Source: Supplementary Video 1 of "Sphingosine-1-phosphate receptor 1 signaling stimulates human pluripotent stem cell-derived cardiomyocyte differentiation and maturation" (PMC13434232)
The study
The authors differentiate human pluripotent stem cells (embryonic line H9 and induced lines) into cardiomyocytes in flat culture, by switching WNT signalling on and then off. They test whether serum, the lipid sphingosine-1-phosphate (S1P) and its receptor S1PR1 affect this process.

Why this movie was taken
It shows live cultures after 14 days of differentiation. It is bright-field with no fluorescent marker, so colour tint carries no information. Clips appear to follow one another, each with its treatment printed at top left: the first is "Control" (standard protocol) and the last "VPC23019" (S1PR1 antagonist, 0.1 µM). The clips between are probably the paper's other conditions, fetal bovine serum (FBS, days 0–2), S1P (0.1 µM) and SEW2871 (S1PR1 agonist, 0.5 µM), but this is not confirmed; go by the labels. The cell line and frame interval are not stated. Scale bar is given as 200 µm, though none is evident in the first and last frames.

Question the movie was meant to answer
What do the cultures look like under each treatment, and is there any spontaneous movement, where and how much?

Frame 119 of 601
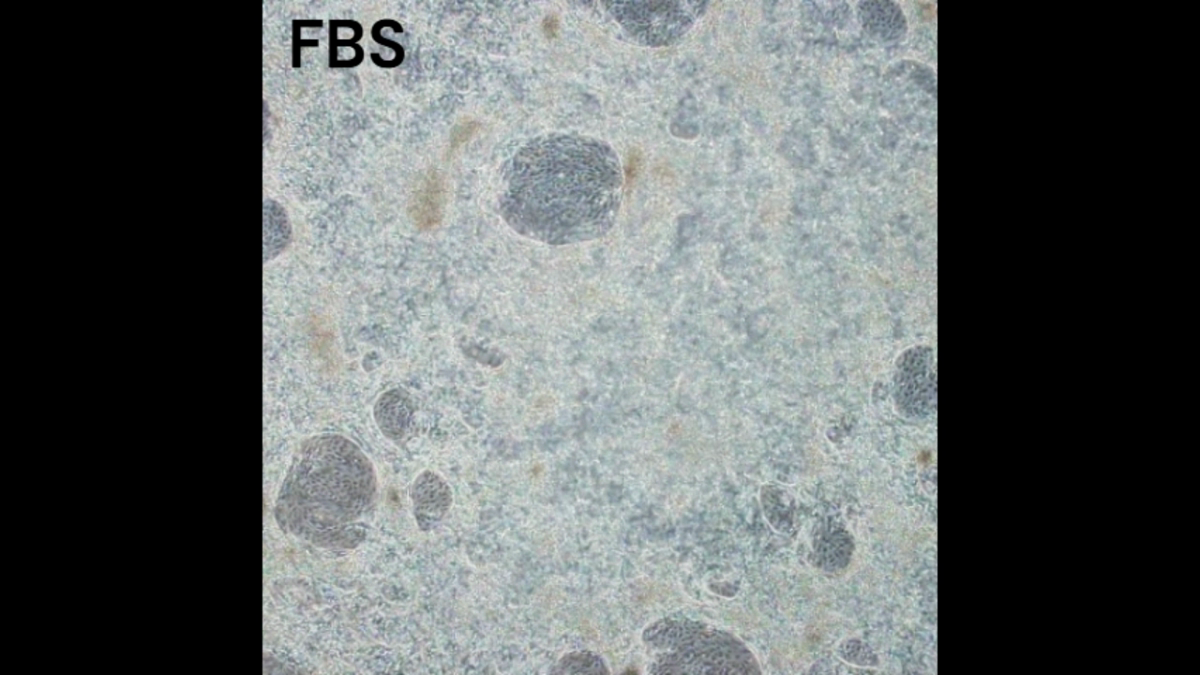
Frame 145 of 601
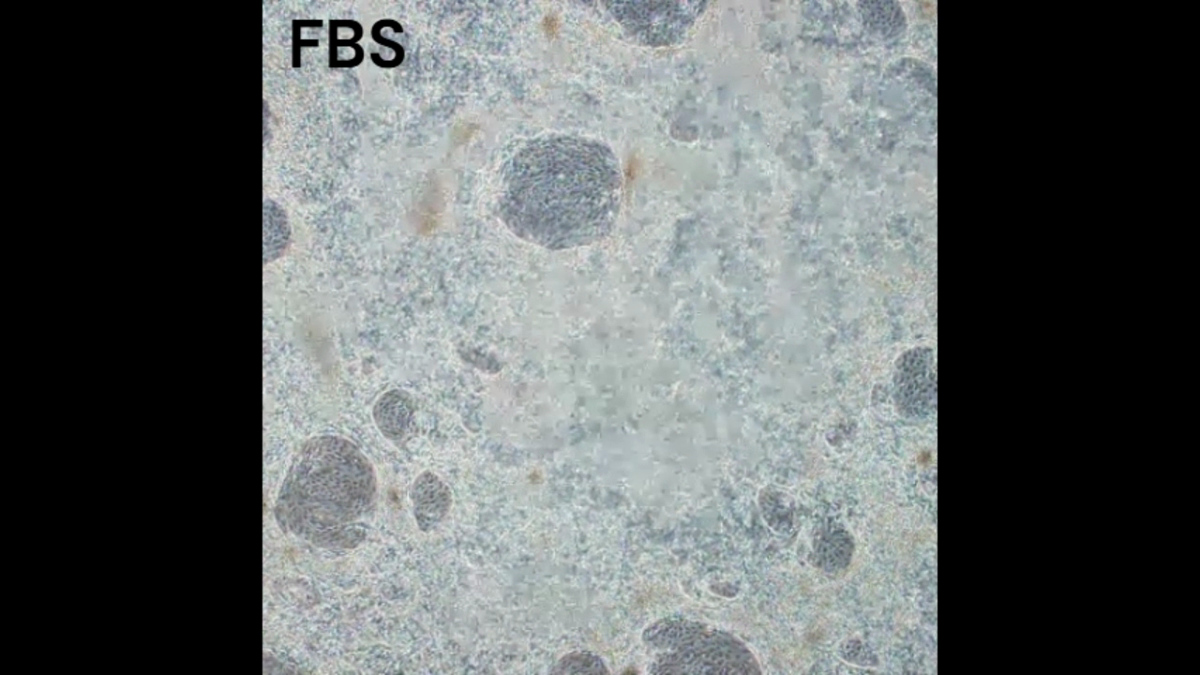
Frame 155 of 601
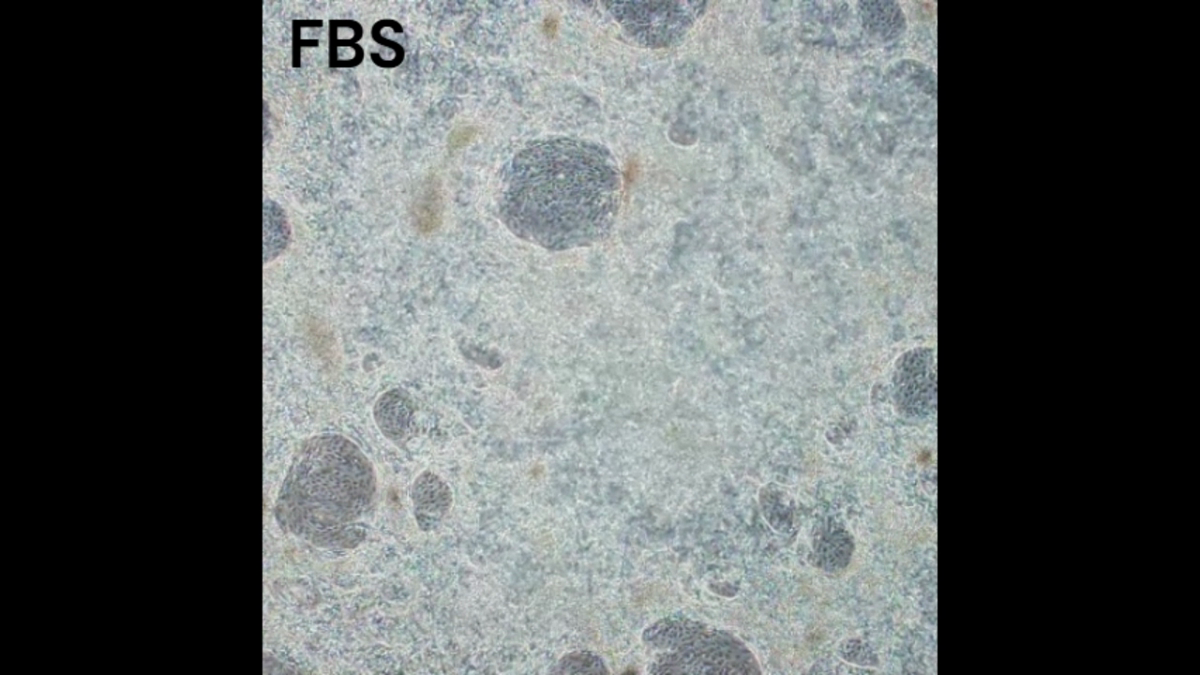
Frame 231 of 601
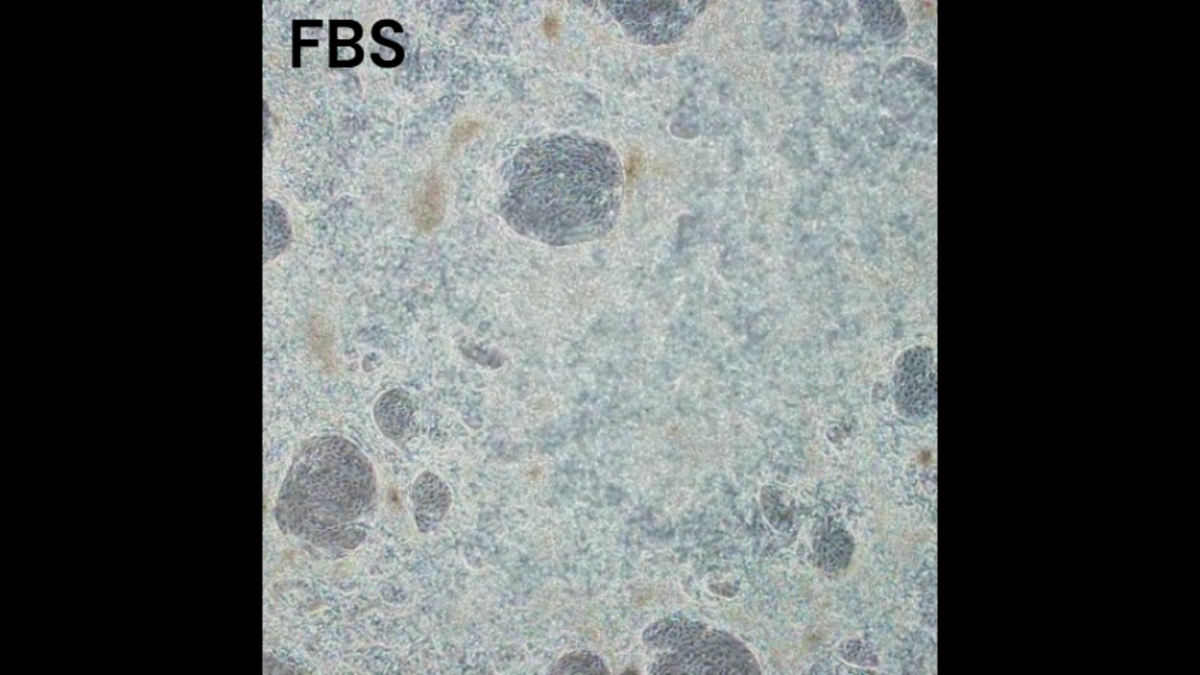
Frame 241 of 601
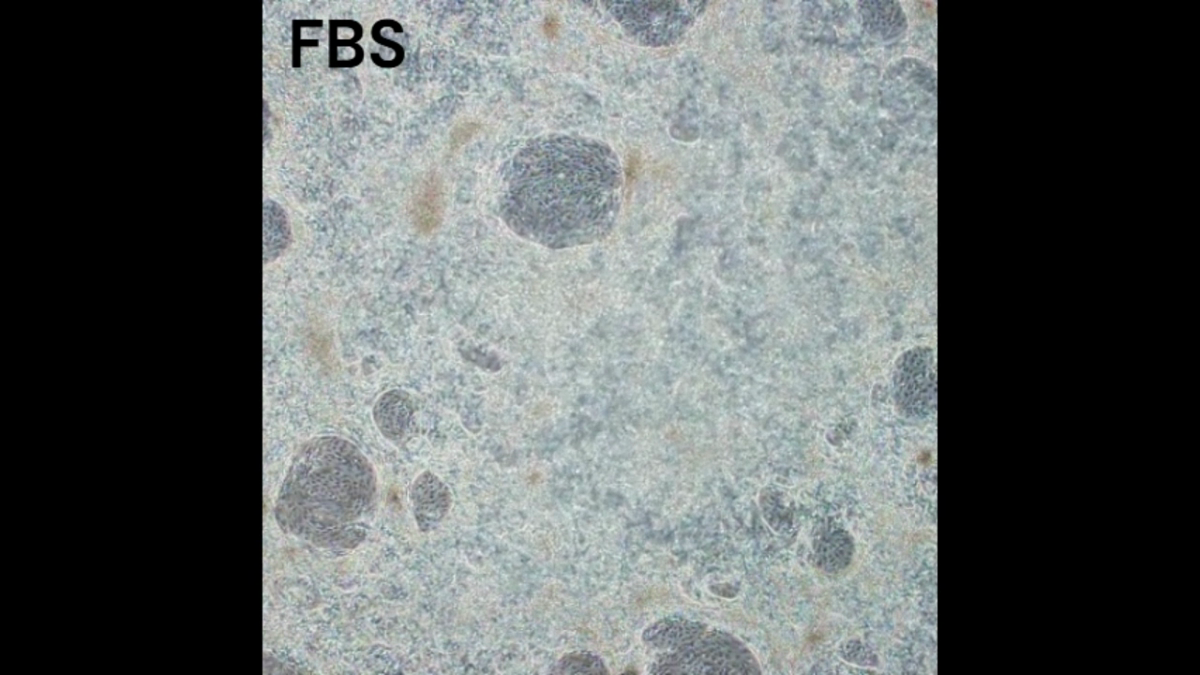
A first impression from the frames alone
Quiet, smooth-edged islands of small packed cells recur in the three serum or agonist cultures and could be a second cell type. The stills show rounded patches of resolved small cells in all three thick sheets and not in the control or VPC23019 fields. Many larger ones hardly move while surrounding tissue beats. Windows in a retracting muscle layer are plausible. A different reading is that they are residual pluripotent, epithelial or other non-cardiac colonies, since small packed cells in smooth rounded groups resemble such colonies. The S1P-pathway treatments might then support a non-muscle population alongside muscle, which matters for purity and safety. One field per treatment limits this.

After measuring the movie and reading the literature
Still cell patches inside beating heart-muscle sheets
In four of nine filmed fields, the four that moved most, human heart-muscle sheets contain round patches of small packed cells that mostly move much less than the tissue around them; which cells these are was never tested.

What the patches are made of, how deep they lie and how they arose cannot be tested here: no stain, z-stack or early time-lapse exists. What follows is shape and motion.

In the serum, S1P and SEW2871 fields, rounded sharp-edged patches of packed cells cover roughly 8%, 21% and 14% of the view. After contrast correction 26 of 27 are quieter than their surroundings, but only 24 of 27 in raw motion. Of 11 tracked, 10 move at the centre by less than half the displacement just outside; four are nearly still, two large ones move 1.6-2.1 px and one is carried along with the sheet. Injected movements of a third of a pixel were recovered, so stillness is not blindness. Whether the cells are smaller than those of the control lawn is uncertain: one measure says so, another overlaps for the SEW2871 patches.

Across this movie and Video 3, patches occur in the four of nine fields with the largest motion (medians 1.8-5.4 px) and in none of the five with less (0.14-1.08 px). One of the four is an S1PR1-knockout culture given S1P plus anisomycin; knockout cells given S1P alone show none and hardly move. This speaks against S1PR1 itself as the cause, with one field each. It associates patches with strong beating and does not show that beating makes them. In Video 2, five of six clips, both controls included, carry smooth round openings that are almost empty, so a sheet can have such outlines without a colony inside.

I therefore favour openings or thin places in a tensed muscle sheet, filled by a flat, weakly contracting layer (about 55%). Against this, motion grades smoothly from rim to centre, as an in-plane island would also show (25%), and in all three fields patch area exceeds the troponin-negative fraction, most in S1P (20.6 against 6.3%), which leaves room for quiet muscle cells (14%). Pluripotent colonies are unlikely but not excluded.

The authors drew dashed beating-region lines around many patches in Figs 1b and 4e, apparently leaving them out. Fig. 2 shows no patch, and the passages and supplement read do not name them. The nearest paper opened, PMC8370973, describes muscle and epicardial-like cells sorting in one dish, with stains. What is left as new is small: measured quietness and occurrence without S1PR1. The deciding test is troponin T with WT1, E-cadherin and OCT4 in confocal stacks, plus time-lapse from day 5.

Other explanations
(a) In-plane islands of a committed non-muscle lineage (epithelial, epicardial-like, endodermal), about 25%. For: packed cells, smooth borders, graded passive strain. Against: nearly empty openings of similar outline in 5 of 6 Video 2 clips. Deciding test (stain, early time-lapse) not available.

(b) Quiet, thin or immature cardiomyocytes, about 14%. For: S1P patch area (20.6%) exceeds the cTnT-negative fraction (6.3%), as does SEW2871 (14.0 vs 9.9%) and slightly FBS (7.9 vs 7.4%); sheet thickness and choice of field could explain this. One patch moves with the sheet. Against: 4 of 11 centres here nearly still. In KO S1P ANI the order reverses (21.2% area, 35.0% cTnT-negative).

(c) Residual pluripotent colonies, about 5%. For: look only. Against: day 14 after WNT switching and few cTnT-negative cells (Fig. 1c). Not excluded; no pluripotency stain of these cultures.

(d) Compression or focus artefact, about 1%. Against: tracking, injected shifts, and the same patches in Fig. 1b.

(e) The S1P-S1PR1 pathway itself supports the patch population (the first reader's causal idea; a separate question from identity): disfavoured. Against: patches fill about 21% of 1 of 1 S1PR1-knockout field given S1P plus anisomycin, and are absent in 1 of 1 given S1P alone. One field each; another S1P receptor combined with anisomycin is not excluded.

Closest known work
Nearest: PMC8370973 (opened, passages): WT1+ epicardial-like cells and cardiomyocytes sort spatially in one flat culture. Same: beating network with organised non-muscle cells. Differs: induced on purpose with BMP4/RA/VEGF; non-muscle layers surround muscle cords rather than fill round patches; identity stained there, not here.

PMC10244346 (opened, passages): day-12 bright field matched to cTnT; muscle is domed and joined in sheets or cords, non-muscle heterogeneous without obvious aggregation. Same: the two can be told apart by look. Differs: no round quiet patches in passages read.

PMC8890088 (opened, passages): CHIR/Wnt-C59 cultures as flat monolayers, patches of monolayer or clumps; no cell-filled quiet patches in passages read.

PMC5920079 (opened, one passage): S1P/LPA enhance cardiomyocyte generation; nothing on patches there.

PMC13270429 (opened, passages): phase contrast predicts purity; patches not described there.

PMC13434232 (source, opened): outlines patches without naming them.

Left as new: measured quietness of the patches, and their occurrence in 4 of 9 fields, including an S1PR1-knockout field.

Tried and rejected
Windowed correlation maps were less clear than tracking. A block phase-correlation script failed on a library argument. Spot spacing did not separate SEW2871 patches from Control lawn; it probably over-detects spots but is reported as a result against 'smaller cells'. Frame-difference cut detection in Video 2 failed because motion there is too strong, and motion inside its openings was not measured. Patch area against cTnT-negative fraction has four fields and no consistent order. Micrometres omitted: no scale bar in the movie. My first version said interiors move 'about 0.1 px' and that the other KO cultures 'do not form a sheet'; the first holds for 4 of 11 patches, and the second is replaced by measured field motion.

